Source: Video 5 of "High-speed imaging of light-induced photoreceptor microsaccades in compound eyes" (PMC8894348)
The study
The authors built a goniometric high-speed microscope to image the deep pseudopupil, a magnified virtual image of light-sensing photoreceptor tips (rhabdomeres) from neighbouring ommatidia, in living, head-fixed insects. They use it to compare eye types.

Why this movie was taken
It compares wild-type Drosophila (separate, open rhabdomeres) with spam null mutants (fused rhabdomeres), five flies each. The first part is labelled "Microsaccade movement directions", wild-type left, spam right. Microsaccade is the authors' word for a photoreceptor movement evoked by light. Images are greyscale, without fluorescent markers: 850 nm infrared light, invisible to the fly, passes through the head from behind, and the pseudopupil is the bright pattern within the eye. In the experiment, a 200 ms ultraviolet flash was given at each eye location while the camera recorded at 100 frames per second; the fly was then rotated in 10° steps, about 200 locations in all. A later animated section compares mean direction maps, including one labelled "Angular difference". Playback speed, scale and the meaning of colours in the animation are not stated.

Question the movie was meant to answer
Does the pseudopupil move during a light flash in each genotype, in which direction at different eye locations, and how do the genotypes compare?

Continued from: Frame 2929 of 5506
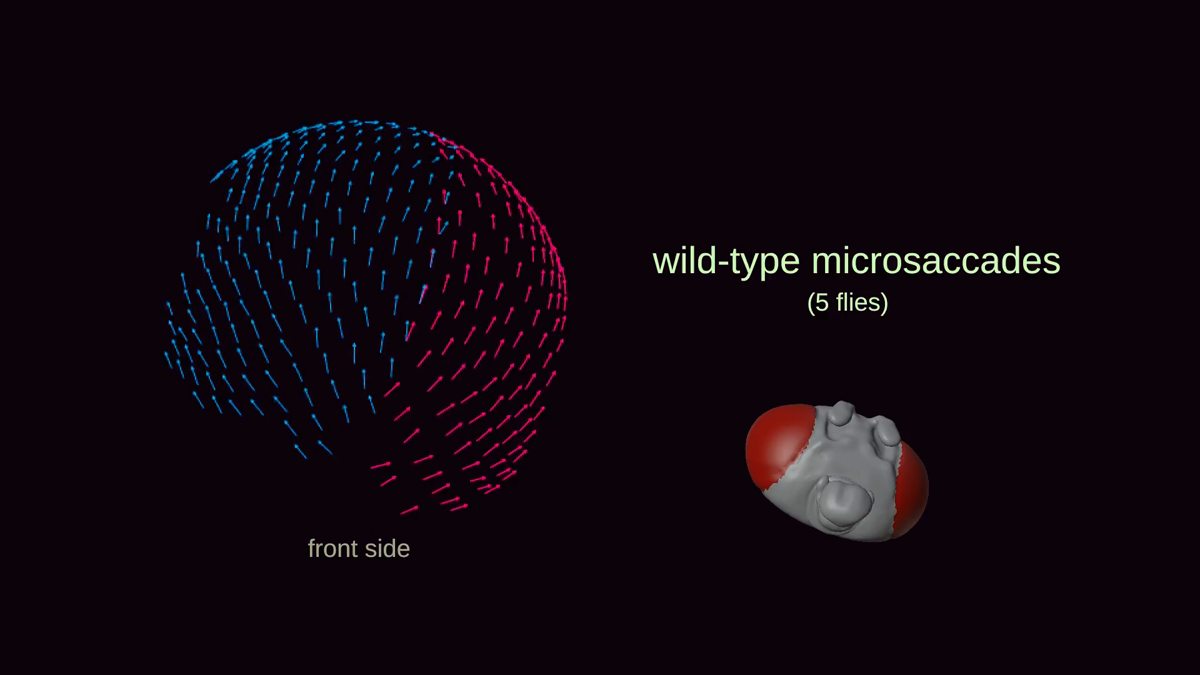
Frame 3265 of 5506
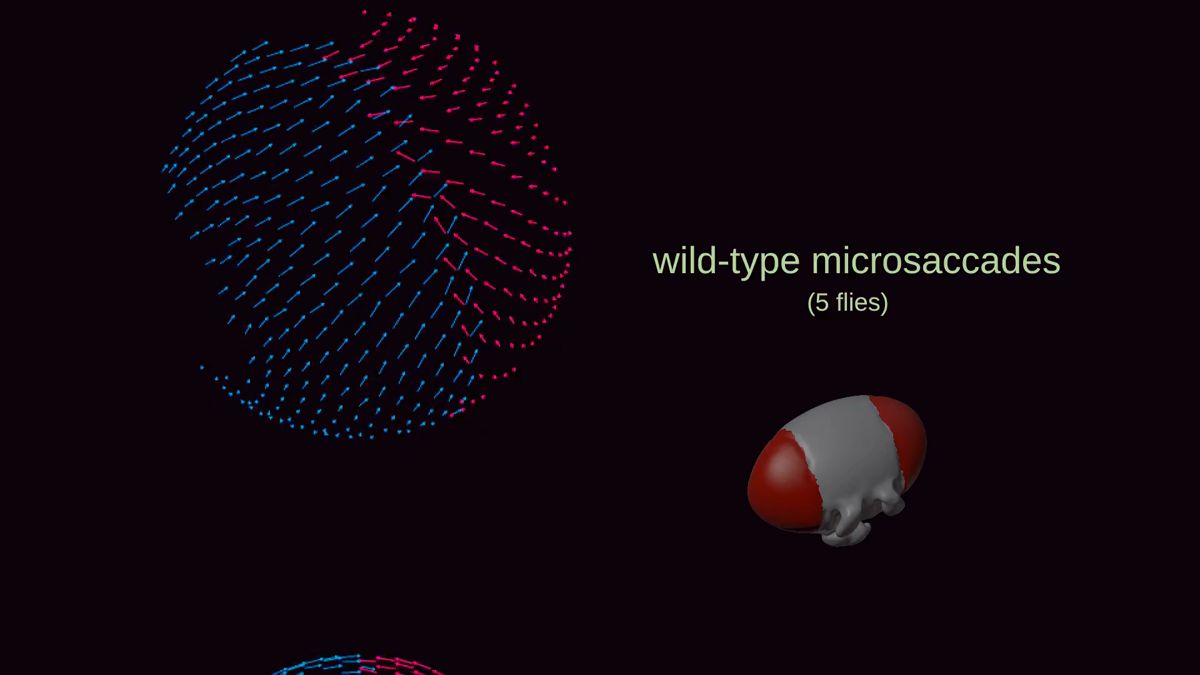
Wild-type photoreceptors in the two eyes pull toward each other across the dorsal head. As the static map turns from the underside, past the right eye, to the top of the head, the "right" label confirms the second half's identity. Along the frontal midline, where both eyes' arrows intermingle, they form narrow Vs pointing up and back over the head. Farther back, they oppose each other more directly. This strengthens my reading that medial movement is real, since it persists when the dorsal retina is seen nearly face-on.

Where both eyes sample the same directions, their rhabdomere tips therefore move in mirrored, crossing directions. Because the lenses invert, the fields of view should sweep oppositely; other work proposes that this mirrored motion aids stereo vision (PMC8944591).

Arrows remain orderly up to the lateral gap, which fits missing sampling rather than failing contraction. Their near-uniform length hides response size: in the live views the dorsal wild-type shifts were much smaller than the frontal ones. A second map, probably *spam*, is just entering and cannot yet be compared.

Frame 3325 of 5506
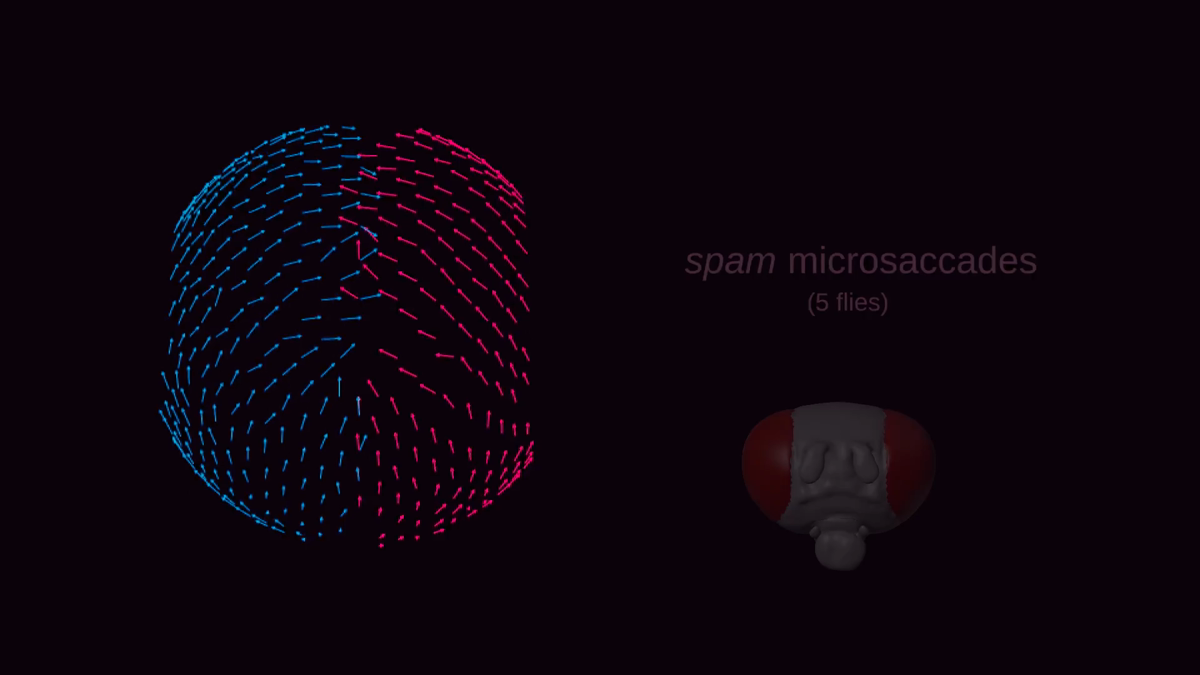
*spam* photoreceptors move in an ordered, direction-specific way, as the first mean map for the mutant now shows for the whole retina. Neighbouring arrows agree and the two eyes mirror each other, in keeping with the small shifts of the fused pseudopupil in the live views. Light-driven movement therefore does not require Spam to hold the rhabdomeres apart, which fits the force arising within the microvilli.

The mutant follows the same general plan: arrows run mostly upward in ventral ommatidia and turn medially in dorsal ones. In this frontal view, however, the eyes' arrows already converge around mid-height, where the wild-type ones ran nearly vertical, and become almost horizontal higher up. Fusion may change how each rhabdom is loaded or anchored, rotating its pull. A different head pitch when the *spam* flies were mounted could also shift the turning zone, so the difference map matters.

Dorsal arrows are present despite the faint *spam* pseudopupils there, but individual flies disagreed widely in several of those live views, so the mean directions there are less secure. Arrow length does not show that *spam* movements were smaller than wild type.

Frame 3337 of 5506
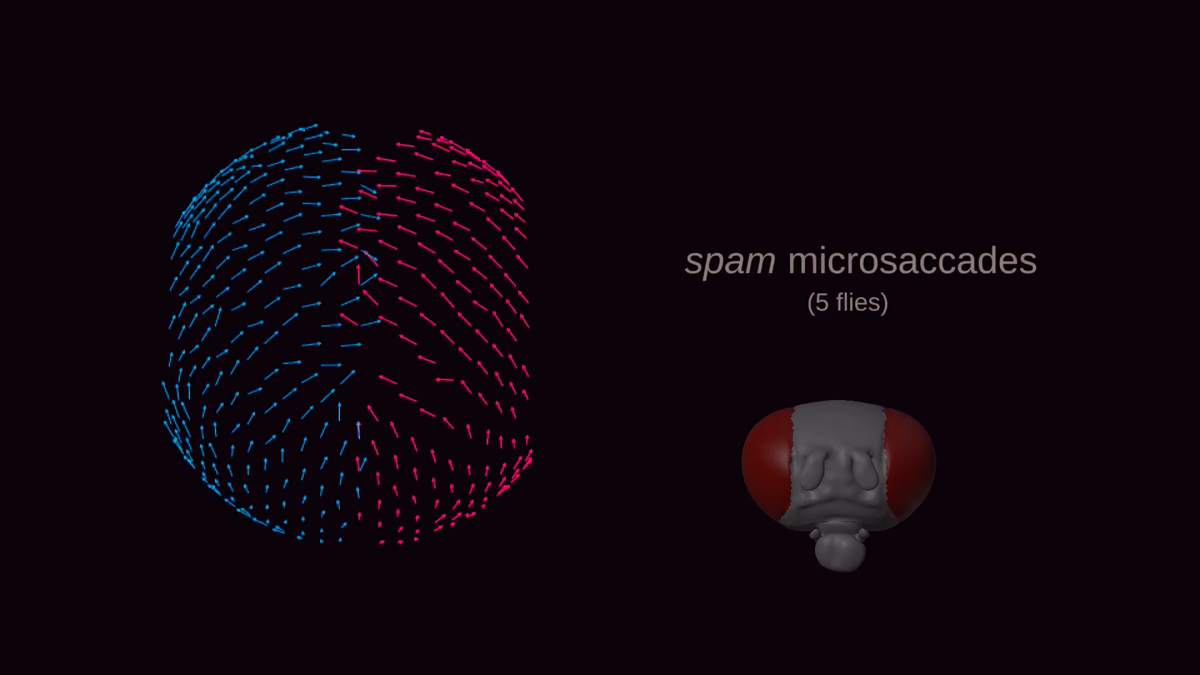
The *spam* photoreceptors show no new response here: the same mean map stays in near-frontal view and tilts only slightly while its label and model head finish fading in. The mutant pattern is therefore stable enough to read more closely.

Near the frontal midline, the turn from upward to medial movement is fairly abrupt. Ventral arrows point nearly straight up, and those just above lean strongly toward the opposite eye. Farther to the side, the same turn is gradual. A few midline arrows disagree with their neighbours and some positions are sparse, so this strip is the least certain part. Faint frontal *spam* pseudopupils probably made tracking noisier, although a sharp local change in how the fused rhabdoms are anchored could contribute. My earlier statement that neighbouring arrows agree holds for most of the retina, but less well at this midline.

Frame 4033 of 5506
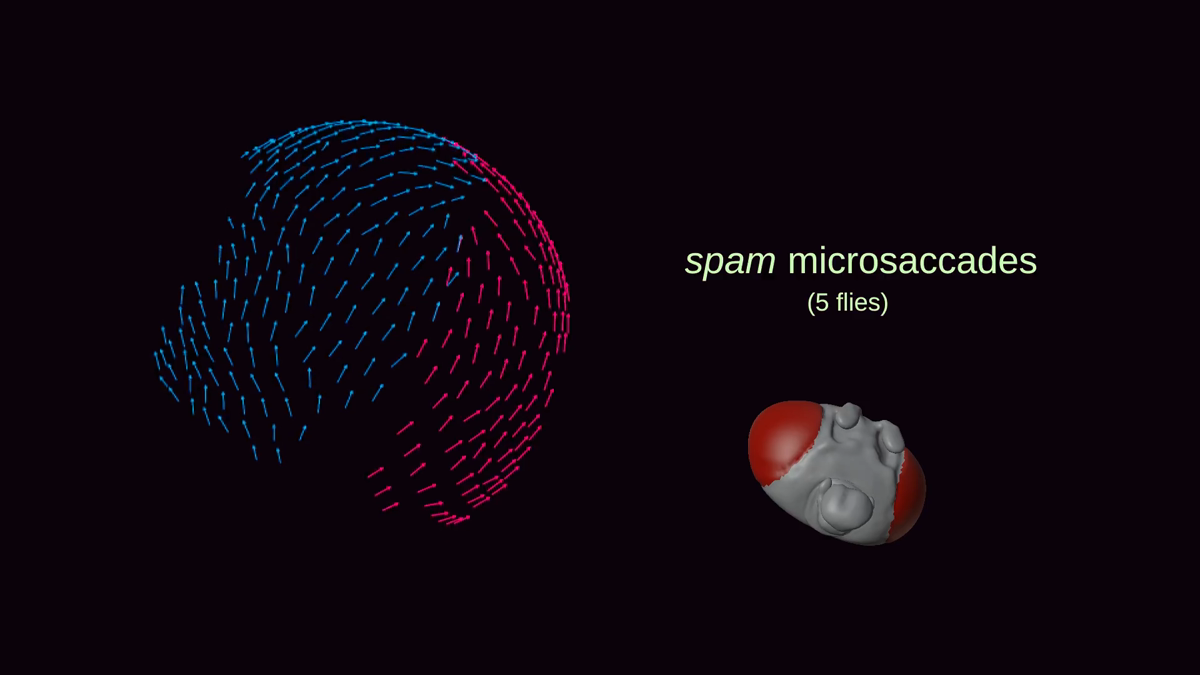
The *spam* photoreceptors' movements form a continuous, mirrored pattern around the head, so fusion leaves intact whatever gives each retinal region its own direction of pull. The static mean map turns from the face over the top, past one side and underneath. From above, the two eyes' arrows point toward the midline. From the side they run obliquely up and medially, and from below the rearmost ventral arrows spread outward before curving forward and in.

This is the wild-type plan of ventral divergence and dorsal convergence, but *spam* convergence seems to begin lower on the face. Because it persists as the view changes, it is not a projection effect. A consistent difference in mounted head pitch could displace the whole pattern this way, while altered anchoring of fused rhabdoms could rotate it locally.

Arrows at one eye's rear dorsal edge are also irregular, so the frontal midline is not the only uncertain region, as I implied. The faint dorsal *spam* pseudopupils probably made tracking noisier there.

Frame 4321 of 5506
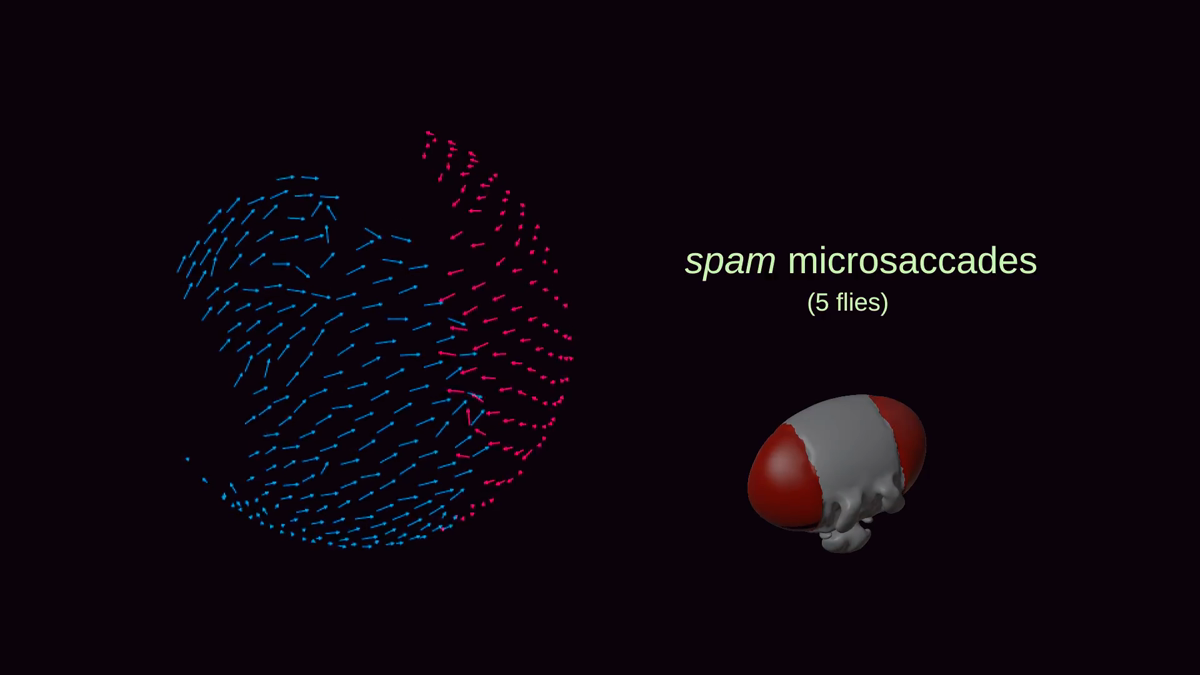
The fused *spam* photoreceptors in the two eyes pull toward each other across the dorsal head, as in wild type. This is the same static map, now turned from an oblique underside view past the face to the top of the head. One eye's arrows sweep obliquely up and medially in side view and nearly straight toward the midline from above, while the other eye's oppose them. Mirrored, crossing motion in the region of binocular overlap therefore does not require separate rhabdomeres. The direct opposition seems to reach farther forward than in wild type, where frontal arrows formed narrow upward Vs, supporting an earlier medial turn but not separating head pitch from altered anchoring.

At the rear dorsal margin, some neighbouring arrows differ by about a right angle or more. I placed this in one eye, but the other's rear edge now looks irregular too, which points to weak tracking or fewer contributing flies there rather than a local reversal of contraction.

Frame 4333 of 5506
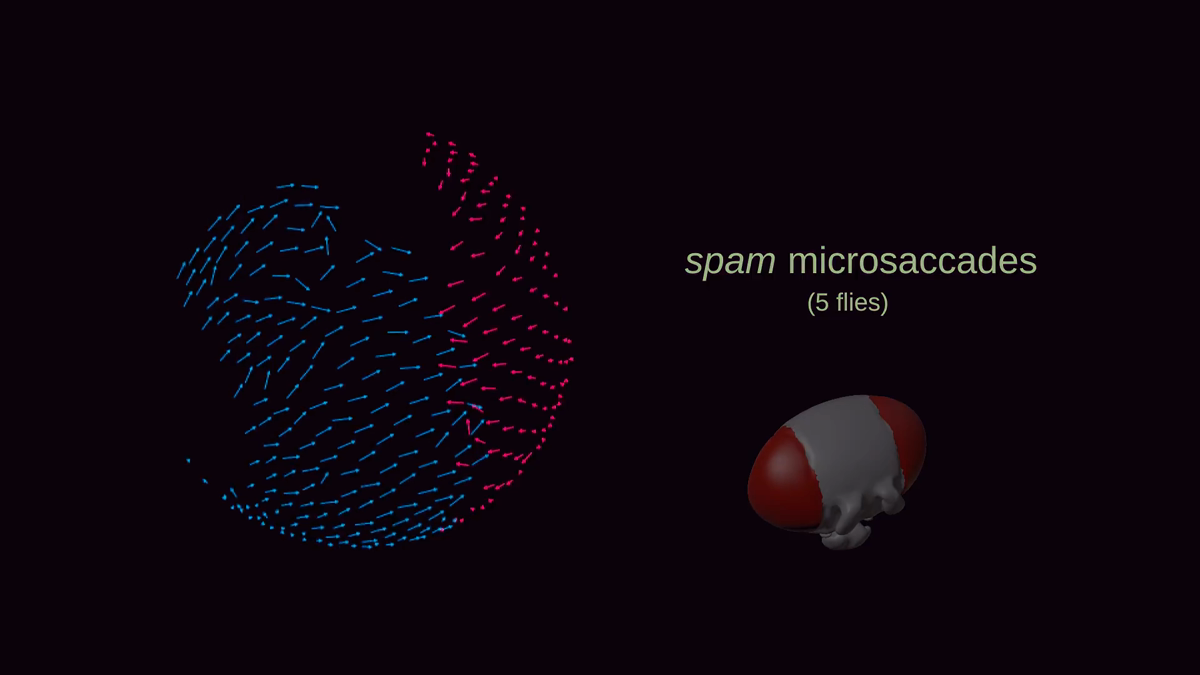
The *spam* photoreceptors show no new response here: their mean map holds the same oblique dorsal view and every arrow keeps its direction, while the arrows, label and model head dim together. This is the end of the *spam* section, not a fading contraction.

The mutant map closes with its main result intact. Fused rhabdomeres still move during the flash, each retinal region has its own direction, and the two eyes pull toward each other over the dorsal head. Whatever sets that direction, probably the way each ommatidium is built and anchored, therefore does not depend on Spam separating the rhabdomeres.

The apparently earlier medial turn in *spam* remains unexplained. A head-pitch offset should displace the whole pattern, whereas altered anchoring could change it locally, so a point-by-point comparison with wild type is needed. The irregular rear dorsal and midline arrows would probably inflate any difference there.

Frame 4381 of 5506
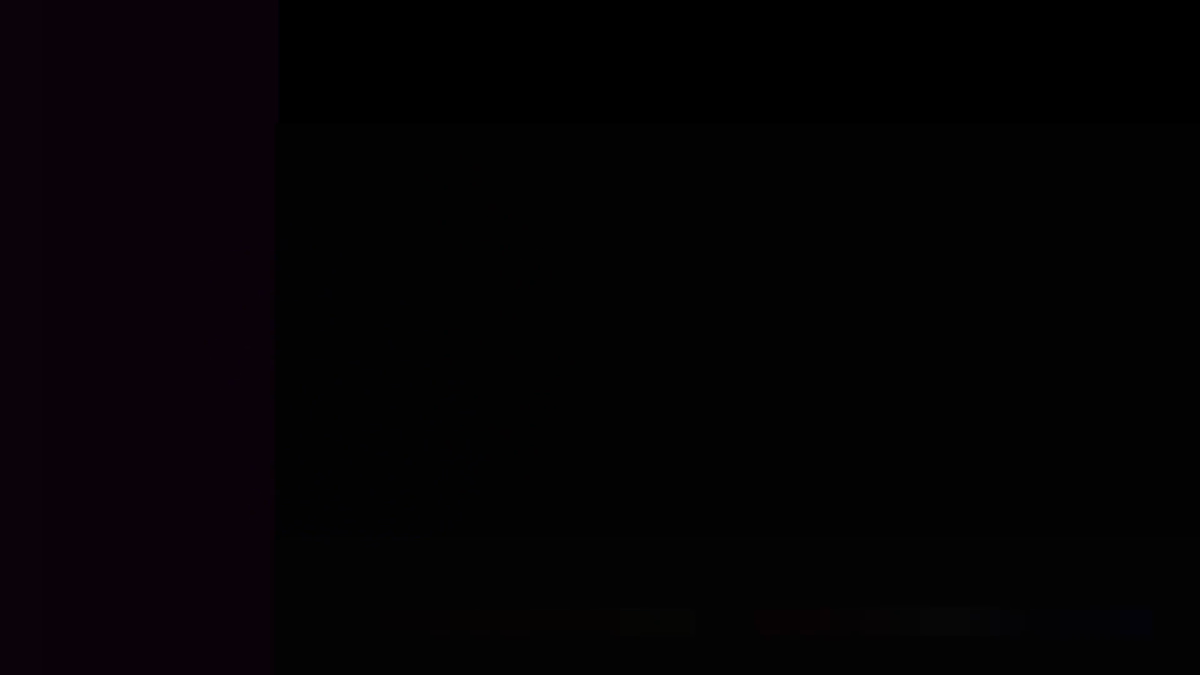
The photoreceptors show no new response here: the *spam* map fades out with every arrow still in place, so the mutant directions read earlier stand unchanged. The movie is moving on, and two graded scales are just emerging, too faint for any labels to be read. They probably belong to the coming genotype comparison; one seems to run in a single direction and the other to diverge from a pale middle, which would suit a signed quantity such as the sense of rotation.

If so, that map could test why *spam* movement seems to turn medially lower on the face. A head-pitch offset should give a smooth, mirror-symmetric difference concentrated where direction changes fastest, while altered anchoring of fused rhabdoms could give a difference confined to certain regions. Scattered large differences at the rear dorsal edges or midline would more likely reflect weak tracking. None of these can be judged yet.

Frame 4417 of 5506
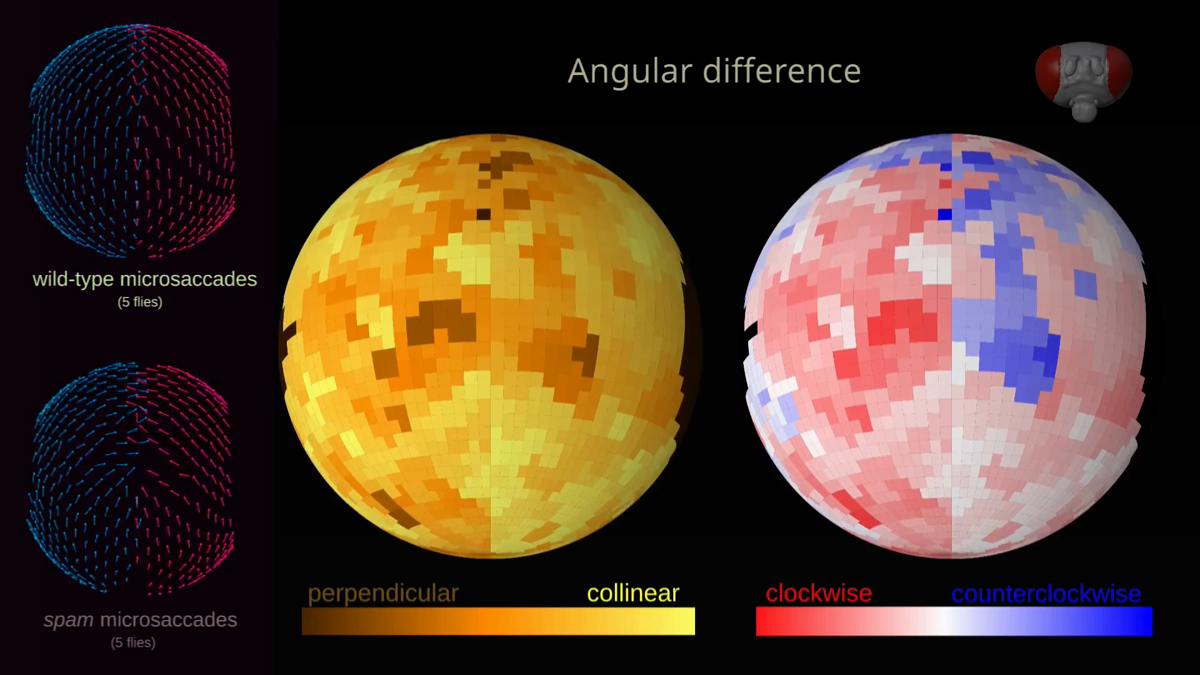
Wild-type and *spam* photoreceptors move within roughly 45° of each other over most of the retina in this frontal view, so losing Spam modifies the pattern of pull without abolishing it. The angular difference map, now fully visible, is closest to collinear in ventral ommatidia near the midline. The largest continuous deviations, about 70–80°, form a patch at mid-height near the front of each eye; one isolated square at the dorsal midline is fully perpendicular.

In those mid-height patches the difference is clockwise in one eye and counterclockwise in the other. If rotation is measured from wild type to *spam*, both mean a turn toward the midline. The arrows show the same turn, and so did the live views, where *spam* pseudopupils leaned medially at steps where wild-type ones still moved nearly straight up. Head pitch remains a plausible cause, since direction changes quickly there, but altered anchoring is not excluded.

Outside the frontal and dorsal zone, both eyes mostly show weak clockwise differences. A mirrored effect of *spam* should reverse between eyes, so head alignment or sampling probably contributes. Isolated dorsal midline squares of opposite sense look more like uncertain tracking.

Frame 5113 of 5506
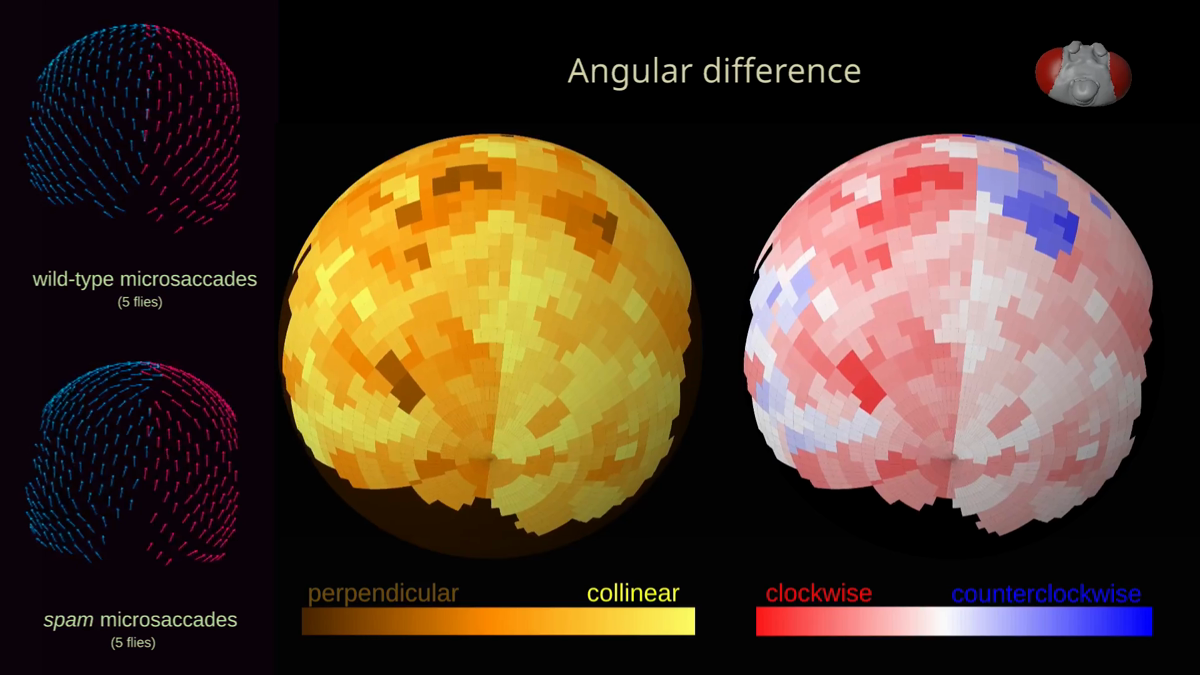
Wild-type and *spam* photoreceptors agree best in ventral ommatidia, so whatever steers their movement there tolerates rhabdom fusion well. The static difference map turns over the top of the head, round one side and underneath. From below, most of the ventral retina is near collinear, with weak clockwise differences in both eyes and one strong deviation in a ventrolateral patch of one eye.

The dorsal retina differs more. The frontal patches are mirrored between eyes, but farther back both eyes are mostly counterclockwise. Head pitch alone should give mirrored differences, so it cannot explain the whole map. Because clockwise from below and counterclockwise from above are the same turn about a vertical axis, a small yaw misalignment probably contributes. The mirrored frontal patches still fit pitch or altered anchoring.

In one eye's dorsal retina, nearly perpendicular squares of opposite sense sit side by side, which supports noisy tracking there. The live *spam* recordings also scattered most between flies in dorsal views.

